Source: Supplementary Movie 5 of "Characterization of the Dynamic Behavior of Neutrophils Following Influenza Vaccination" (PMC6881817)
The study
The authors use intravital two-photon microscopy in living, anaesthetised mice to follow neutrophils in the popliteal lymph node, which drains the footpad, after footpad injection of UV-inactivated influenza virus (A/PR/8/34) as a vaccine.

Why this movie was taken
It is a low-magnification (10x) view meant to show the whole lymph node at once, in a LysM-GFP mouse. Green: LysM-GFP cells, which the authors treat as neutrophils. Blue: collagen, by second harmonic generation. The frames also contain red, orange and whitish signal that the caption does not explain; the study injected labelled antibodies and dextran in some experiments, but which were used here is not stated. Single panel; scale bar 100 µm. The first usable frame is black with a white line, probably part of an opening title. No clock is visible in the frames supplied. The matching figure image is given as 3 h after vaccination, and cells were tracked for 30 min; that this movie covers exactly that period is not stated. Frame interval not given.

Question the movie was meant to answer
How do neutrophils move within and between the different areas of the lymph node after vaccination, and does their motility differ from place to place?

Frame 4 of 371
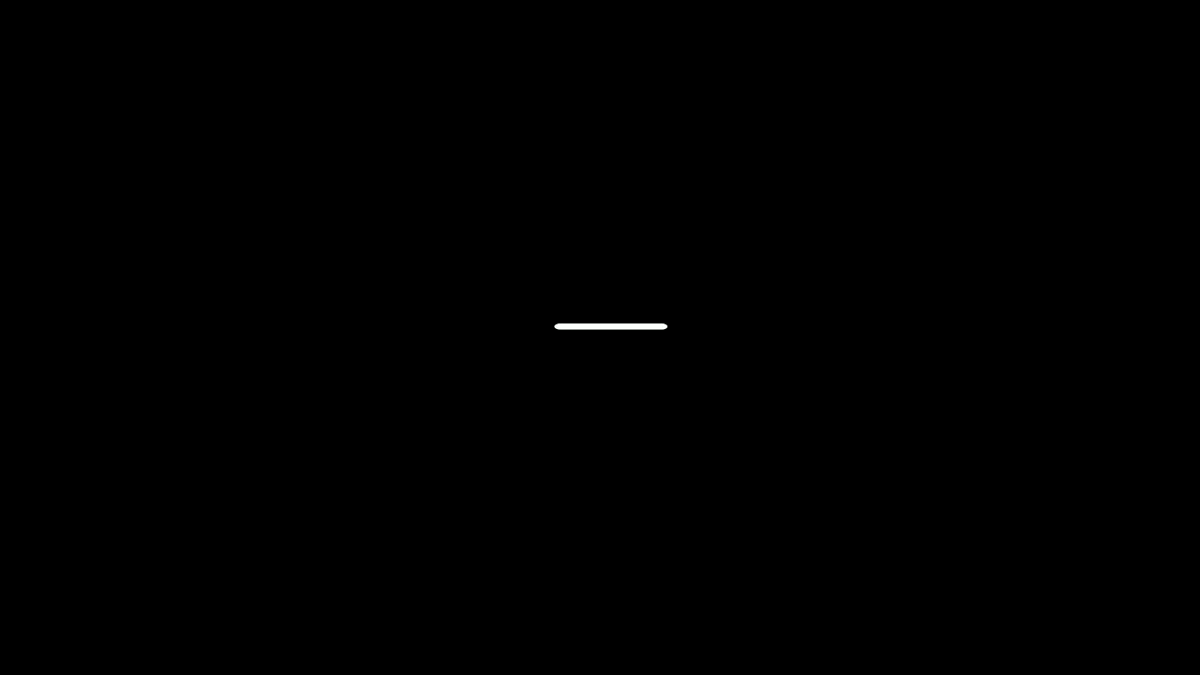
The popliteal lymph node filters lymph draining from the footpad, so UV-inactivated influenza injected there should reach it within minutes. Lymph enters through the collagen-rich capsule into the subcapsular sinus, where macrophages capture viral particles, then passes toward the medulla; B-cell follicles and the T-cell zone lie between. In other work, macrophages that sense virus or die release IL-1 and chemokines, and neutrophils arrive within hours from blood or through afferent lymphatics. Once inside, they crawl by actin-driven amoeboid movement, steered by chemoattractants such as CXCR2 ligands and leukotriene B4, and may gather in swarms, take up antigen or contact other immune cells.

In this mouse, LysM-driven GFP reports myeloid cells, mostly neutrophils but potentially some monocytes and macrophages, while second-harmonic signal marks fibrillar collagen, chiefly the capsule and its surroundings. The whole-node view asks whether neutrophils travel between compartments and whether location sets their speed or persistence.

The node's state cannot yet be read: this frame shows no tissue even when brightened, only a line that is probably part of an opening title. The absence of GFP here therefore says nothing about neutrophil numbers. If the movie matches the figure, recruitment should already be under way, about 3 h after vaccination.

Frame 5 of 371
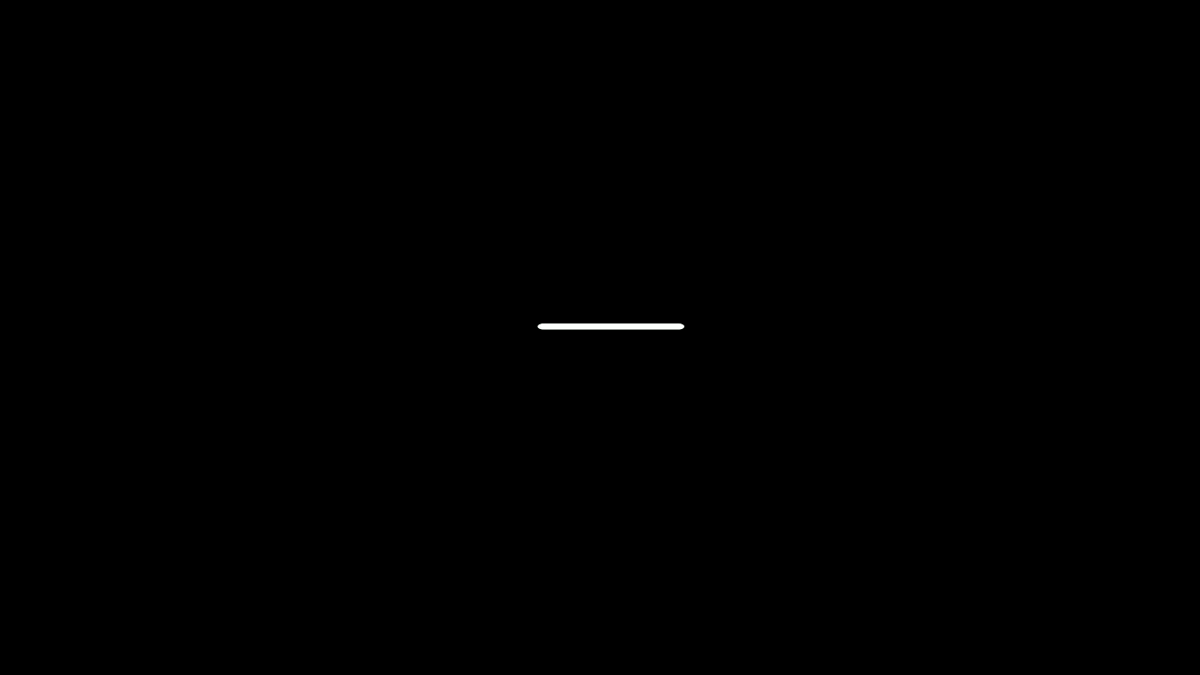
The lymph node is still out of view, so nothing can be learned yet about its neutrophils or where they are moving. The only change is that the line has lengthened evenly at both ends on an otherwise empty field, which fits an animated opening title and not a cell, vessel or collagen fibre. No LysM-GFP cells or second-harmonic signal from the capsule appear even after brightening, and this blank says nothing about whether neutrophils have arrived.

The first tissue frame will give the useful baseline: where LysM-GFP cells already sit relative to the collagen capsule and the node interior. That starting distribution matters because a compartment can fill by cells crawling in, by cells slowing and staying, or by new arrivals from blood or lymph, and only following cells from a known start can begin to separate these.

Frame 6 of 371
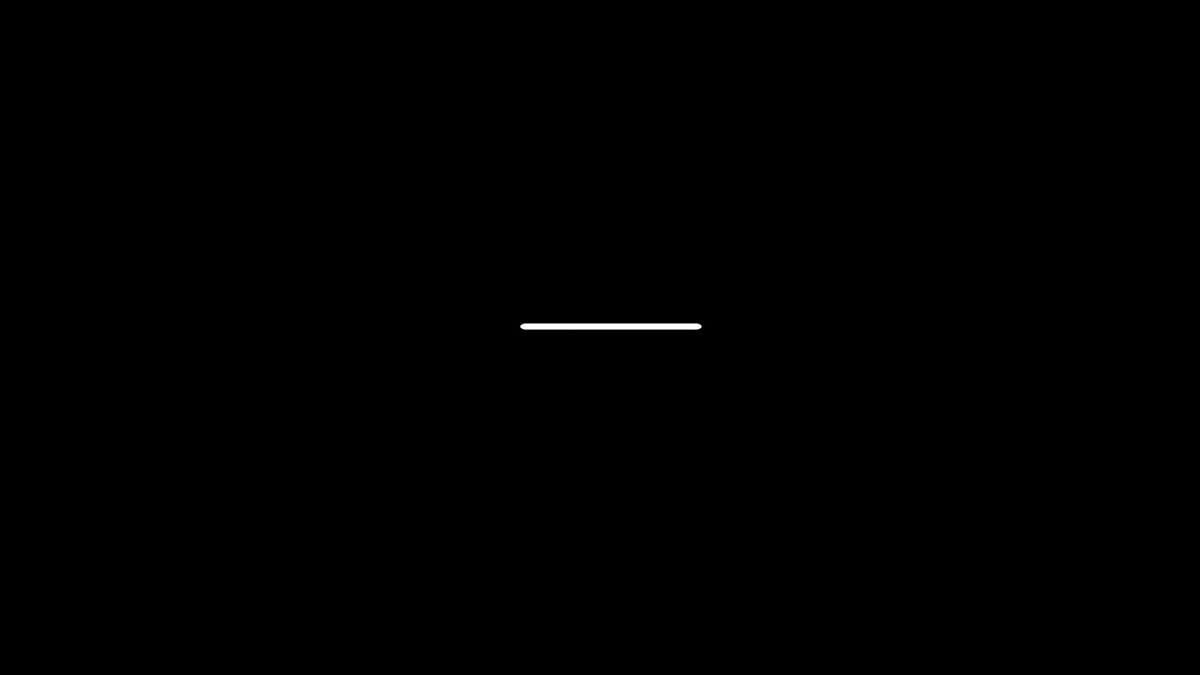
The lymph node has still not come into view, so this interval shows nothing of its neutrophils, capsule or compartments. The only change is that the line has again lengthened about equally at both ends while staying straight and equally thick, which strengthens the earlier reading of an animated title. A crawling neutrophil would instead have a leading and a trailing end and would shift its whole body.

The frames spent on this title are not time in the node's response, so they should be left out when cell speeds or arrival are judged. The baseline for LysM-GFP cells therefore remains unset, and whether their motility differs between regions is still entirely open.

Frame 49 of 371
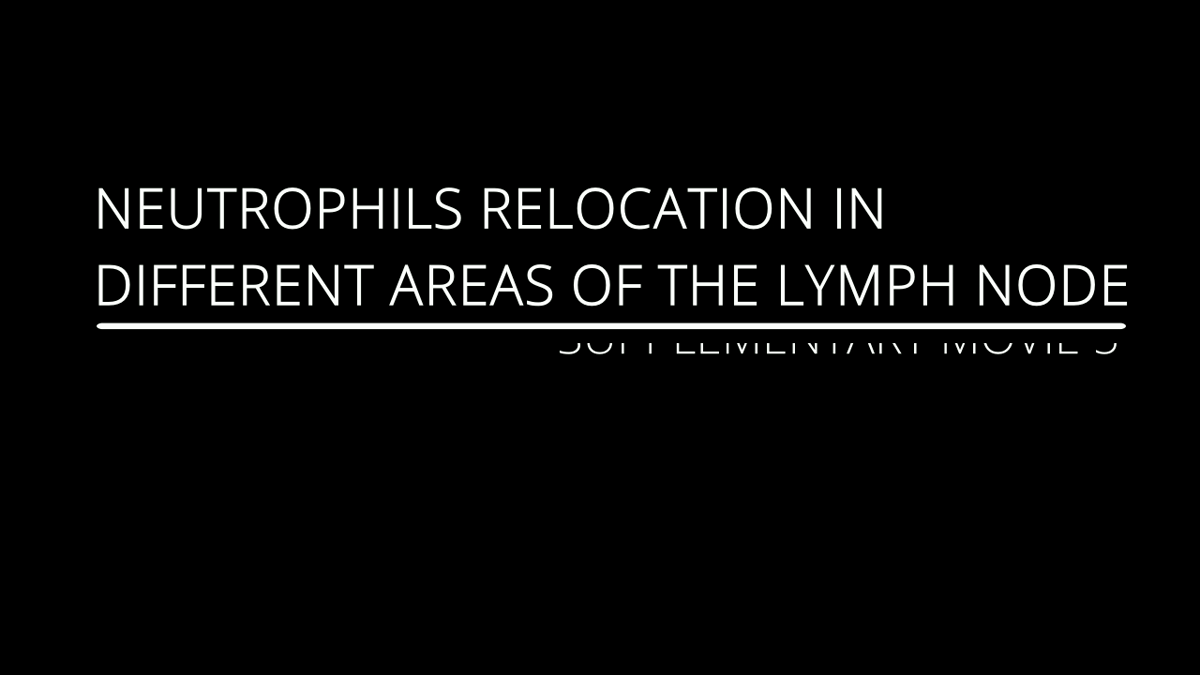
The lymph node has still not been shown, so its neutrophils remain unobserved; the opening title is now confirmed, as the line has become the rule under the words "Neutrophils relocation in different areas of the lymph node".

That wording states the authors' reading: neutrophils change position among regions of the node. It is a claim to test against the tissue frames, not evidence yet. True relocation would need individual LysM-GFP cells to be followed out of one area and into another, for example from beneath the collagen capsule toward the interior. A shift in where GFP is brightest would be weaker support, because cells could also enter from blood or lymph, leave, or move out of the imaged depth. At low magnification, neighbouring cells may merge, and drift of the whole node with breathing could mimic migration unless the capsule's collagen stays still while the cells move.

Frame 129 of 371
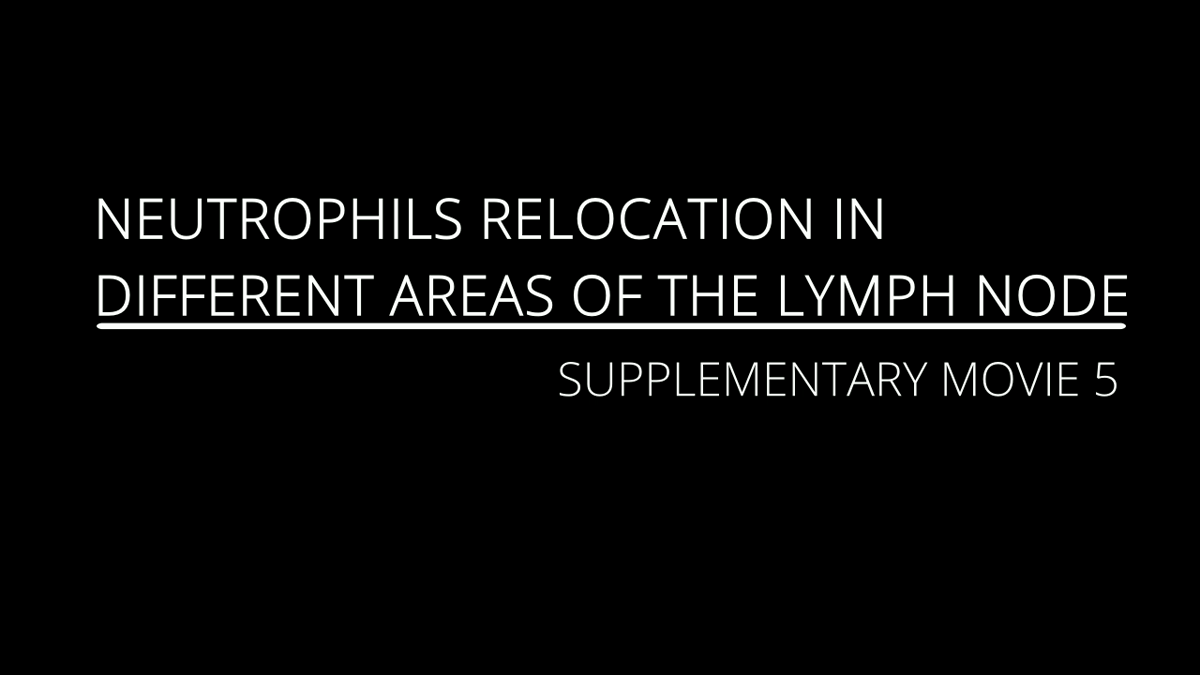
The lymph node is still unseen, so the neutrophils' positions and speeds remain unknown. The finished title now identifies Supplementary Movie 5, and its heading has begun to sink toward the rule, probably the start of its exit before tissue appears. More than a third of the movie's frames have passed without any LysM-GFP cell or capsular collagen in view, so frame number cannot be read as time since vaccination.

This bears on how motility can be judged later. In other lymph node imaging studies, neutrophils often crawl at several micrometres per minute, so over half an hour a persistent cell could cross 100 µm or more, while one that turns often or pauses would stay within its compartment. If the tissue sequence does cover about 30 minutes, movement between neighbouring areas is plausible, but crossing the whole node would require unusually straight, sustained migration.

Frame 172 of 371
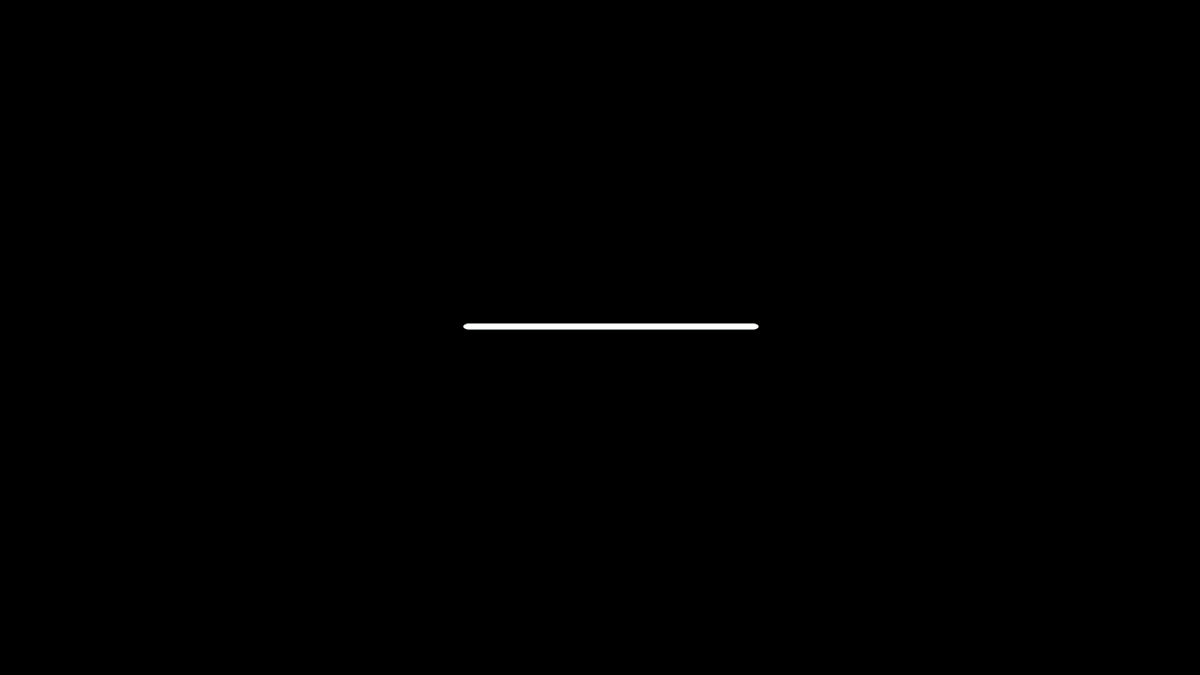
The lymph node has still not appeared, so this interval adds nothing about where its neutrophils are or how they move. The title has now withdrawn, with both lines of text gone and the rule shrinking evenly from its two ends, which confirms the earlier guess that it was leaving; no LysM-GFP cell or capsular collagen has been seen by nearly halfway through the file.

When tissue does appear, speed alone will not explain a regional difference. Neutrophils could slow in one area because they adhere to macrophages holding viral antigen, because they gather around a local chemoattractant source, or because dense stroma and packed lymphocytes impede them. Cells that stop in clusters would favour the first two, while cells that keep moving but turn often would fit confinement or weak guidance better. These are possibilities to test, not findings from this movie.

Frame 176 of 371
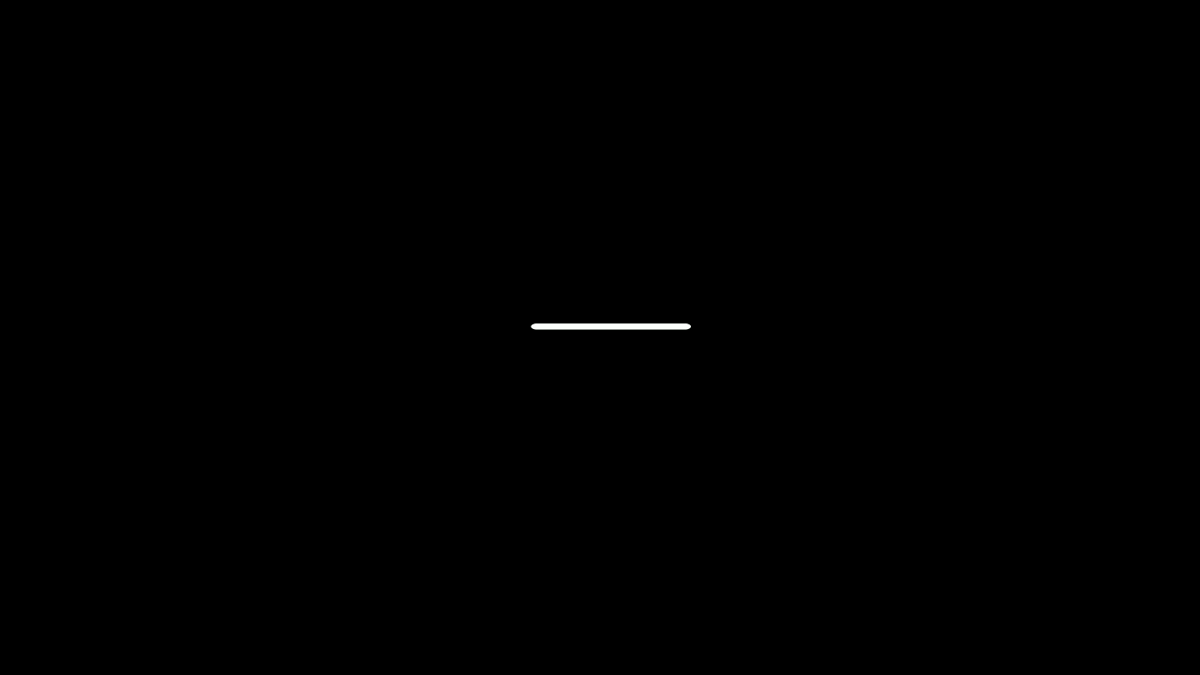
The lymph node is still out of view, so its neutrophils and their regional motility remain unobserved. Only the title rule has changed, shortening by the same amount at each step from both ends, which shows the title finishing its exit and reports nothing about the tissue.

One caution for the coming frames concerns which cells carry the GFP. In other work, LysM-driven GFP is brightest in neutrophils but also labels some monocytes and macrophages, and the macrophages of the subcapsular sinus and medulla are largely sessile. If the node's edge or medulla appears to hold slow LysM-GFP cells, some could be resident macrophages and not arrested neutrophils. Cells that stop after having crawled would be better evidence for neutrophil arrest than cells that never move.

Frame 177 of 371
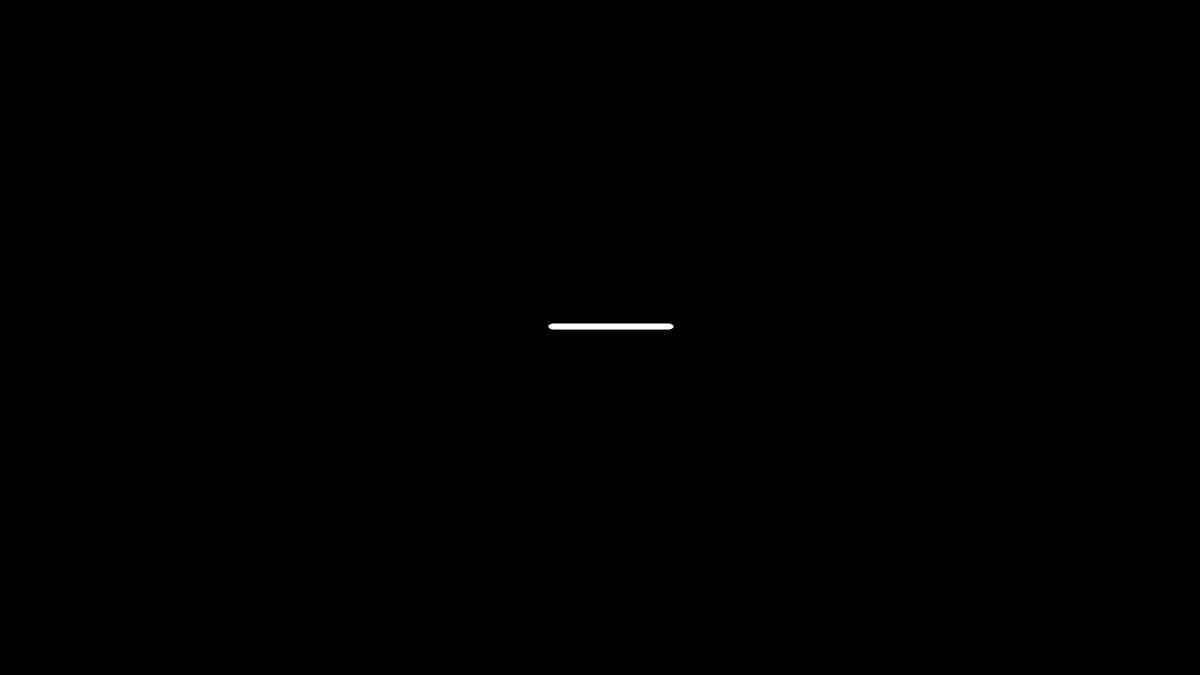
The lymph node is still hidden, so this interval shows nothing of its neutrophils; only the title rule has shortened further from both ends, and no LysM-GFP cell or capsular collagen appears even after brightening.

Where the cells sit when tissue appears will say less about how they came in than it might seem. In other work, neutrophils delivered by afferent lymph stayed mainly in the subcapsular and medullary sinuses and largely kept out of the parenchyma [PMC8231499], whereas those recruited from blood through high endothelial venules had occupied the interfollicular zones, medulla and subcapsular sinus by 4 h [PMC4401519]. Cells beneath the capsule or in the medulla would therefore fit either route, while cells between follicles would fit blood entry better. Position alone can be only suggestive, and a cell seen arriving would be stronger evidence.

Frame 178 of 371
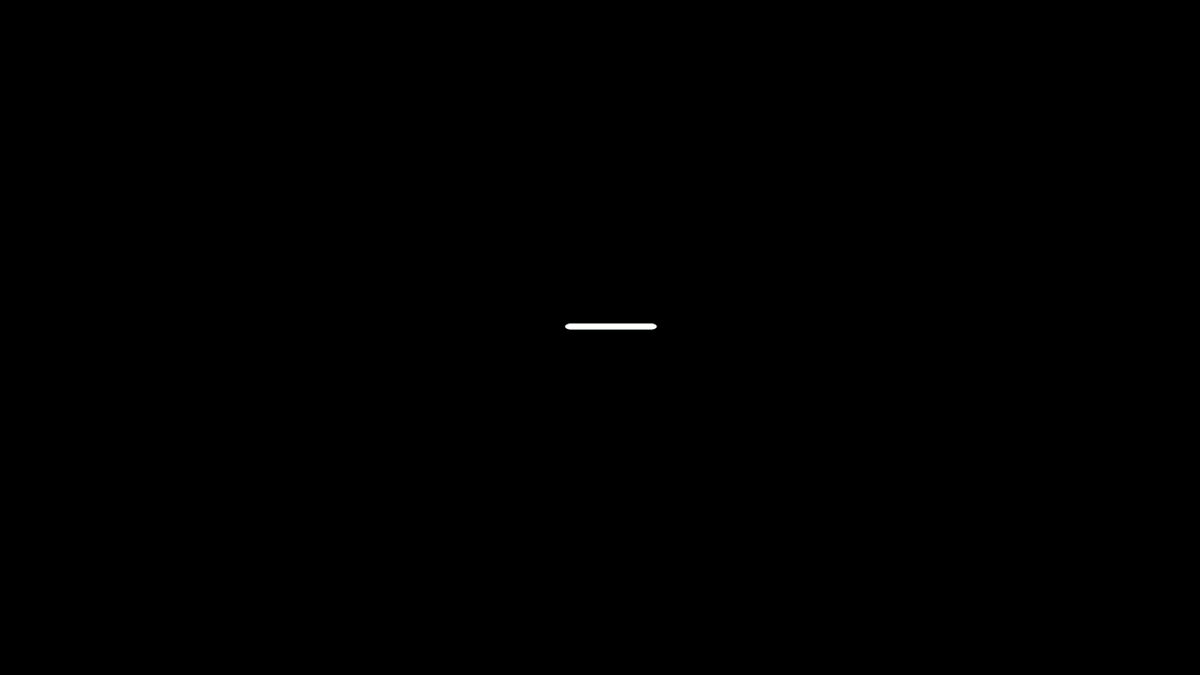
The lymph node remains out of view, so its neutrophils cannot yet be located or followed; the title rule has only shortened again, equally from both ends, and no LysM-GFP cell or capsular collagen shows even after brightening.

The coming tissue frames are described as carrying a further signal that the caption does not explain, and its pattern may help to define compartments. An injected dextran confined to blood would trace branching vessels, whereas dextran or antibody arriving in lymph would line sinuses or fill the macrophages there, since in other work these cells readily take up such tracers. Where that signal coincides with LysM-GFP, the cell could be a neutrophil that has taken up tracer, a labelled macrophage, or two cells overlapping at low magnification. Until its source is known, it can suggest an anatomical region but cannot name one.

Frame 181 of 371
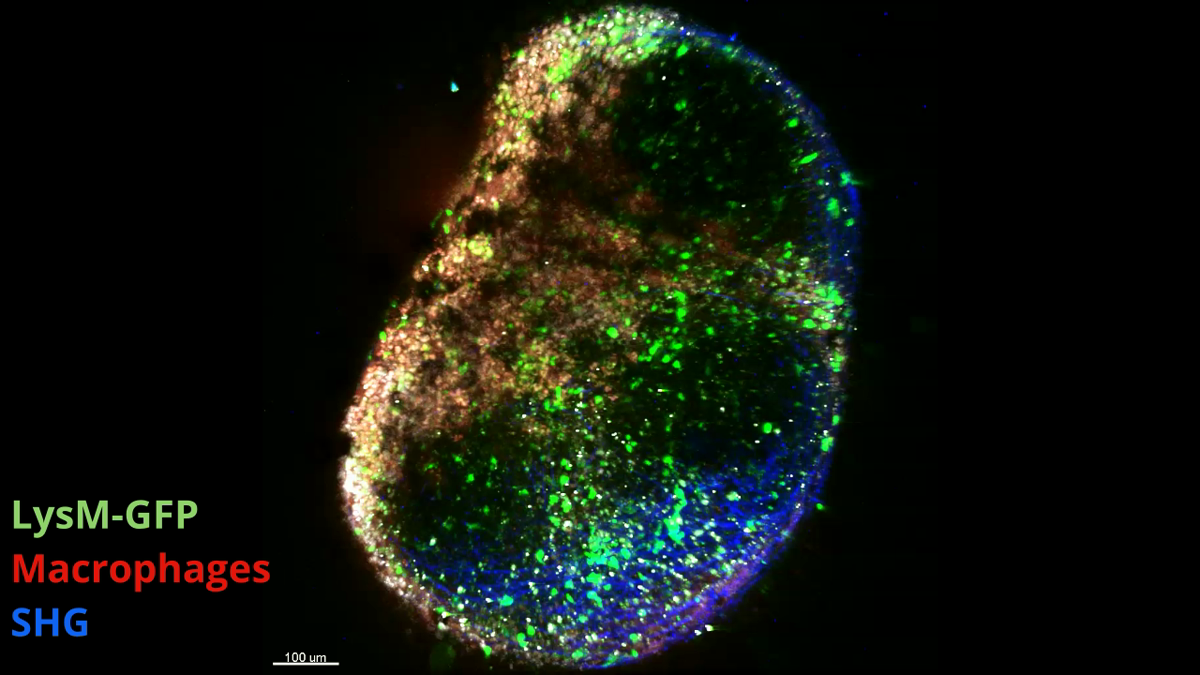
The lymph node's neutrophils are already spread through several compartments in this first tissue view, so recruitment had begun before tracking starts. LysM-GFP cells dot the collagen-rich capsule and the dark interior, and they form merged groups several tens of micrometres across in the collagen-rich area. Such groups could be early swarms, cells held at a shared chemoattractant source, or neighbours stacked in depth.

The on-screen key assigns the previously unexplained red signal to macrophages. These pack one flank and extend inward, probably as medulla, while the rounded macrophage-poor areas may be B-cell follicles. A band of macrophage signal and GFP cells runs between two of these areas to the opposite capsule, possibly an interfollicular route. Mixed signal in the macrophage zone could mean neutrophils lying against macrophages or macrophages expressing LysM-GFP themselves; the whitish spots remain unidentified.

This wide distribution fits entry by lymph, by blood or both. It shows where cells are, not yet whether they move.

